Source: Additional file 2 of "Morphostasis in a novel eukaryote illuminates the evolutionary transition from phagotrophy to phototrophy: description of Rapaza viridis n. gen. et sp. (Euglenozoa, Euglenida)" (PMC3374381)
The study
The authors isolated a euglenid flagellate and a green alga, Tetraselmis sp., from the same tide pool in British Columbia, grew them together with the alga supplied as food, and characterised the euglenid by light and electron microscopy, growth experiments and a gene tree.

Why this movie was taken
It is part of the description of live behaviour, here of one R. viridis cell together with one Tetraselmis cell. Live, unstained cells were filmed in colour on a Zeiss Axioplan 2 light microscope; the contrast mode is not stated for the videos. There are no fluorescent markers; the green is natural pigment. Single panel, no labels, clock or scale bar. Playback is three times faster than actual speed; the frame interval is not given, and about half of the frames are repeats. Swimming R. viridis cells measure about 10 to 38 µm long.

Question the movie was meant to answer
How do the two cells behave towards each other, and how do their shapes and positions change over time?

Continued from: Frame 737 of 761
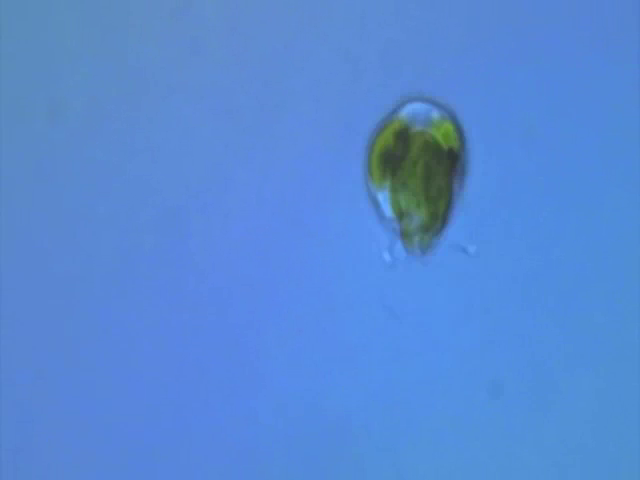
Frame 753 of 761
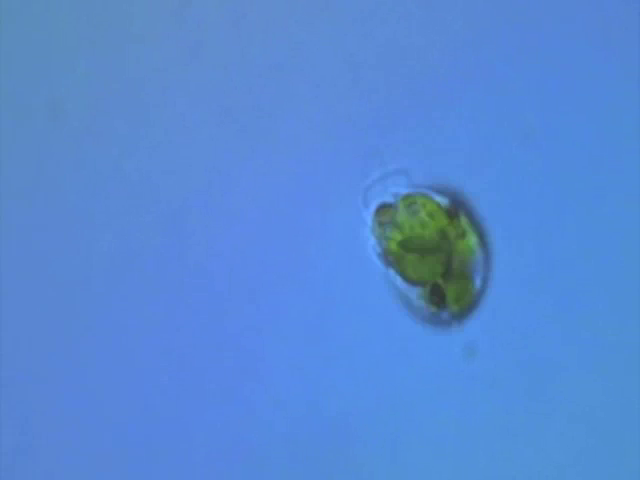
*Rapaza* keeps tumbling with the alga deep inside: the tip bearing the threads swings to the opposite end, then around the side and into an oblique view. For most of the interval a small particle nearby barely moves while the pair turns and travels about half its own length past it. The movement is therefore mostly the cells' own, and changing threads suggest beating flagella drive it.

The middle of the turn separates predator from prey well. *Rapaza*'s brighter, smooth plastids and up to four dark bodies form a layer around the rear, while the grainier, duller mass of *Tetraselmis* fills the front half and ends in a small projecting knob; in lengthwise views its tapered front stands beyond the euglenid's rounded rear as the narrow end of the pair. Its tip is therefore still outside, and no inward movement can be measured. Several strands leave both sides of this knob, which fits the alga's four flagella and rear-first swallowing, although one looped flagellum could be counted twice.

In the newest view, the mass looks lobed and crossed by a dark bar, probably overlapping chloroplast lobes rather than prey breaking up. Reddish-brown spots occur near the threads and on *Rapaza*'s flank, so each cell's eyespot may be present, but neither can be assigned.

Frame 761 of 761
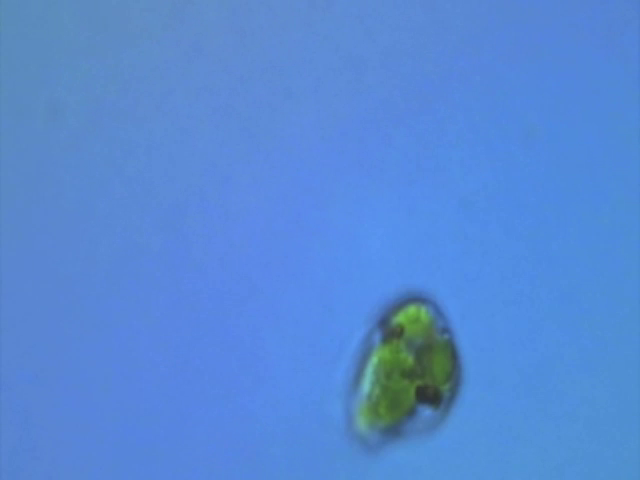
*Rapaza* ends the movie still tumbling with most of *Tetraselmis* inside, and the swallowing is not shown to finish. The pair first swings end for end with nearly the same face toward us. The alga's mass, its dark bar, the small rounded knob and the dark bodies all keep their relative places, so the prey turns as cargo fixed within the predator. The knob still projects at the front, and long threads sweep out beside it, again fitting the alga's flagella and rear-first swallowing.

The pair then travels a little under one body length, at first with the tapered, thread-bearing end leading, and rolls to another face, probably driven by beating flagella. Bright plastids now lie near *Rapaza*'s surface and the largest dark body borders a clear end. The tip and threads were plain just before; they are not visible in the last view, where the narrow end is out of focus, so this is no sign that the alga has been fully taken in.

Across the movie, a firmly held, half-exposed alga became largely enclosed while *Rapaza* repeatedly contracted and lengthened. Pellicle-driven pumping probably helped, but digestion is not shown.

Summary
*Rapaza viridis*, itself carrying plastids, holds and largely engulfs a *Tetraselmis* cell of similar size. Only frame numbers can serve as times. At frame 1 the alga is already gripped, about half exposed. From the start to about frame 590 *Rapaza* repeatedly shortens, rounds and re-lengthens, with the clearest stretches near frames 43, 87, 195, 249, 319, 385, 461 and 573. Its plastids pack around the alga during contraction, and clear cytoplasm returns to its rear during extension. Sliding pellicle strips, known from other flexible euglenids (PMC6283989), probably drive this, and the pumping may help work the feeding opening over the prey. The alga becomes necked during contractions (from frame 83; clear at 179), and by the full stretch near frame 385 the neck persists in extension. Over the same cycles the pair shortens from stretch to stretch and less alga stands beyond the predator's front. From about frame 659 the joined cells tumble, so later outline changes are mostly rotation. The turning shows the alga deep inside, surrounded by *Rapaza*'s plastids and margin, but a tip still projects as late as frame 759. The last frame is too defocused at that end to tell. Capture, completed swallowing and digestion are not shown.

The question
The movie answers partly. *Rapaza* acts as a predator: it keeps hold of *Tetraselmis* throughout, changes shape actively, and encloses most of it. The alga stays in one piece, becomes necked, and shows no escape. Frame 1 shows the half-exposed prey, frame 179 the contracted predator and shouldered alga, and frames 705 and 737 the alga's rounded end deep inside. Comparing like phases gives a rough course. At full stretch the pair is about 17% shorter near frame 319 than near frame 87, and about 25% shorter near frame 461, and the exposed alga beyond the front margin falls to about half or less. Fully contracted, the pair is about 15 to 20% shorter near frame 523 than before frame 230. The alga itself does not visibly shorten, so deeper enclosure is the likeliest reason, though weaker stretches and slight rolling may contribute. Frame 659 alone misleads, because viewing angle produced its smooth oval. After that, rotation hides any further inward movement. One pair cannot show how typical this is.

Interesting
First, the alga probably enters rear-first with its flagella still moving, since threads shift at its exposed tip into the late frames and a pale pit lies at that end; in *Tetraselmis* four flagella emerge from an apical depression (PMC8309209). Prey may thus be swallowed alive. Confidence is moderate, because some threads could be *Rapaza*'s, whose flagella are long in the companion movie. High-speed filming of many captures, with prey flagella labelled beforehand, would test it.

Second, the walled alga develops a lasting neck, and its exposed tip turns pale from about frame 280. The feeding rim may squeeze hard enough to deform the theca and push the chloroplast back, or the theca may be locally weakened; a turn of the alga could also expose its pale pit. Confidence is moderate that the neck is real and low on its cause. Electron microscopy of pairs fixed mid-ingestion, or a theca stain, could distinguish these.

Third, the pair changes from mostly pumping to mostly tumbling near frame 659, after a pause with little shape change. *Rapaza* might resume swimming once the prey is largely inside, or the alga's flagella might turn the pair. Between frames 739 and 757 the pair moves past a nearly still particle, so this late movement is mostly its own. Confidence is high in the change and low in which cell drives it. Tracking many pairs, including ones fed deflagellated prey, would test it.

